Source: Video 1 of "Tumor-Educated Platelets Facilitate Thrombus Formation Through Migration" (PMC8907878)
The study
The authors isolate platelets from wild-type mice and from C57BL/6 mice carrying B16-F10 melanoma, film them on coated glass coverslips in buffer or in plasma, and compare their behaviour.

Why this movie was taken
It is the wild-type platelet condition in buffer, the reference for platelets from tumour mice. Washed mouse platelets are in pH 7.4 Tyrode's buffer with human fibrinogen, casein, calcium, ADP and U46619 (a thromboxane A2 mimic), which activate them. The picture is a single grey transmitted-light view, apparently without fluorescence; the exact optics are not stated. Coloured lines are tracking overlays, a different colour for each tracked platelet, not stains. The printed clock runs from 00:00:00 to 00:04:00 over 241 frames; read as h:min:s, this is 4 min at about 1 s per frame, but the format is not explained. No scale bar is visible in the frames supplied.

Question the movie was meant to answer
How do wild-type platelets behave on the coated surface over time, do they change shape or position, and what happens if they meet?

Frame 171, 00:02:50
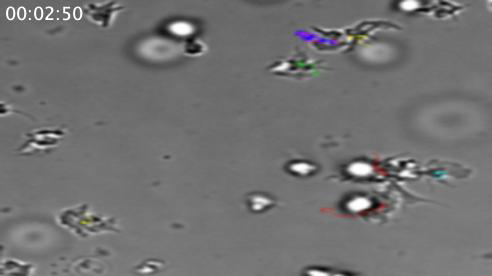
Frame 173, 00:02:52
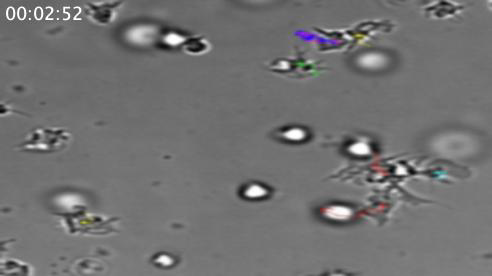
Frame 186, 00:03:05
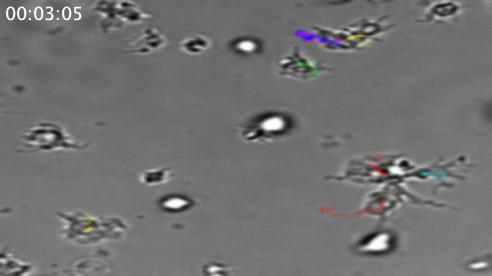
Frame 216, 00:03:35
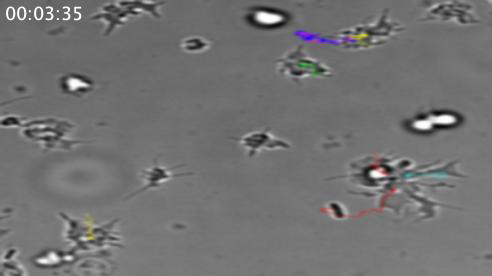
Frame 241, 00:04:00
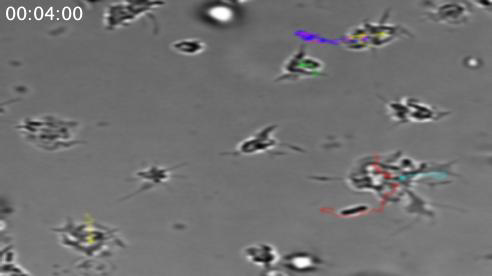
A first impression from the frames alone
Cell bodies gather at the centre while their outer sheets and filopodia stay put. Seen: the tracks of the fourth and lower platelets run inward to nearly one point, but the fourth cell's outer fan still reaches almost as far at 4:00 as at 3:05, and thin sheets and filopodia still occupy the lower side after the lower track has climbed. The group's footprint therefore shrinks much less than its track centres suggest, which refines my word 'compacts'. Inference: cytoplasm and granules may be pulled toward shared contacts while distal integrin adhesions hold. This would be body relocation within spread cells rather than whole-cell migration, and centroid tracking would count it as movement.

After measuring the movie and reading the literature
Platelet bodies move first, thin edges follow
In one cluster of touching mouse platelets, the dense centres of the two cells that were measured slid toward the group before their thin outer edges moved, and the edges then drew back partly in one cell and largely in the other.

The tests that would settle the cause cannot be run here: nothing is labelled or inhibited, and no isolated platelet was measured as a control. What follows concerns two cells of one group.

The first reader said that the bodies of the fourth and lower platelets run inward while their outer sheets stay put. The first half is right in 2 of 2 cells. The second half is true of neither cell throughout, though the fourth keeps a visible fan.

The fourth platelet lands near frame 124, sends out a thin fan on its far side by frames 161-173, and its dark body slides along the arm toward the group. With the coloured overlay masked, the dark band goes from x=438 at frame 145 to 410 at frame 205. Until about frame 181 the tip stays near 473 while the band moves about 15 px. Then the tip also comes in, about 10 px by frame 196, and ends at 455-459. The retreat is therefore 16-21 px against 28 px for the body: delayed and incomplete, but not absent. The fan also fades, its outer pixels falling from 548 to 221 after frame 186. The cyan overlay travels further than the band and may end on the junction.

In the lower platelet the dark band rises from y=218 to 204 while the lower edge remains near 225 to frame 191; the edge then follows to 207, and the cell's area there falls from 1306 to 341 px. Body first, rear later is a normal migration or contraction cycle. The sheet left at lower right grows from 315 to 799 px and belongs to the third, untracked platelet.

The group's footprint falls 17% (26% with holes filled; 29% without the third cell's sheet), much less than the distance between track ends. That part of the reader's caution holds.

I favour contraction of joined, spread platelets with late release of thin edges; contraction, and pulling by the contact, are inferred. Delayed rear release and polarisation of the fourth cell alone remain open. No other movie gives a measured repeat: one Video 2 contact looks similar by eye and overlay, but its unmarked pixels do not confirm it, and another leaves no visible sheet. The violet platelet in the main movie appears to move as a whole.

Fig. 1Ea shows this group without discussing body and edge (text). The nearest paper opened, PMC7666582, already describes platelets whose edges collapse or persist according to adhesion while they polarise. What remains new is the timing in one contacting group: a small caution about tracks in clusters.

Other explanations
1. Slow whole-cell migration with delayed rear release. Fits the lower cell well (rear withdrawn, area -74% from frame 171); fits the fourth cell in part, since its tip also retreats. About 0.6 for the lower cell, 0.2 for the fourth.
2. Polarisation of the fourth cell by itself: outward lamellipodium with the body taking the rear, as in half-moon migrating platelets. For: the fan appears at frames 161-173 as the body begins to move. Against: the tip then retreats. About 0.2, and it may coexist.
3. Sheet ownership error: true for the lower-right sheet (third platelet); not for the fourth cell's fan, followed from its landing near frame 124.
4. Tracking artefact: after about frame 205 the cyan marker may follow the junction, since it travels about 36-40 px against 28 px for the dark band. About 0.2 for the late part; it does not explain the band.
5. A landed platelet at the centre and a dark rod that becomes a dot near x=405 confuse the centre, but do not make the inward band.

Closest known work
Nearest: PMC7666582 (passages opened). Platelets on non-cross-linked fibrin(ogen) remove ligand, the associated lamellipodial edges collapse, stable edges persist, and the cells polarise and migrate; with Arp2/3 inhibited, spike-like filopodia stay attached. Same: contraction against adhesions of unequal stability, edges that hold or collapse. Differs: described for individual platelets with labels, not bodies gathering at a platelet contact. Left as new: only the timing of body and edge in one touching group.
PMC5668372 (passages opened): filopodia pull fibrin and neighbouring platelets are drawn into secondary clusters by contraction. Differs: in a fibrin mesh; no outer sheet left behind in the passages read.
PMC9860818 (passages opened): internal platelet contraction, Rho-kinase dependent in wild type. Differs: suspension, thrombin, symmetric.
PMC10465724 (not opened; abstract): traction by actomyosin in spreading platelets.

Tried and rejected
Rejected: that the outer sheets stay put (fourth tip retreats 16-21 px; lower cell loses about 74% of its area from frame 171). Rejected: that the lower-right sheet is the lower cell's remnant. Failed or uninformative: drift on small marks; first control script; violet pair as an internal control, where margins jumped with overlay masking and neighbours, though by eye its old position is empty by frame 220, i.e. whole-cell displacement, a count against a general rule; Video 2 green dense span, which returned to its start in unmarked pixels; Video 2 cyan/magenta area, which did not shrink (2034 at frame 121, 1922 at 241) because the segmentation caught a fixed neighbour. No free-standing platelet was measured as a control for body movement without contact.

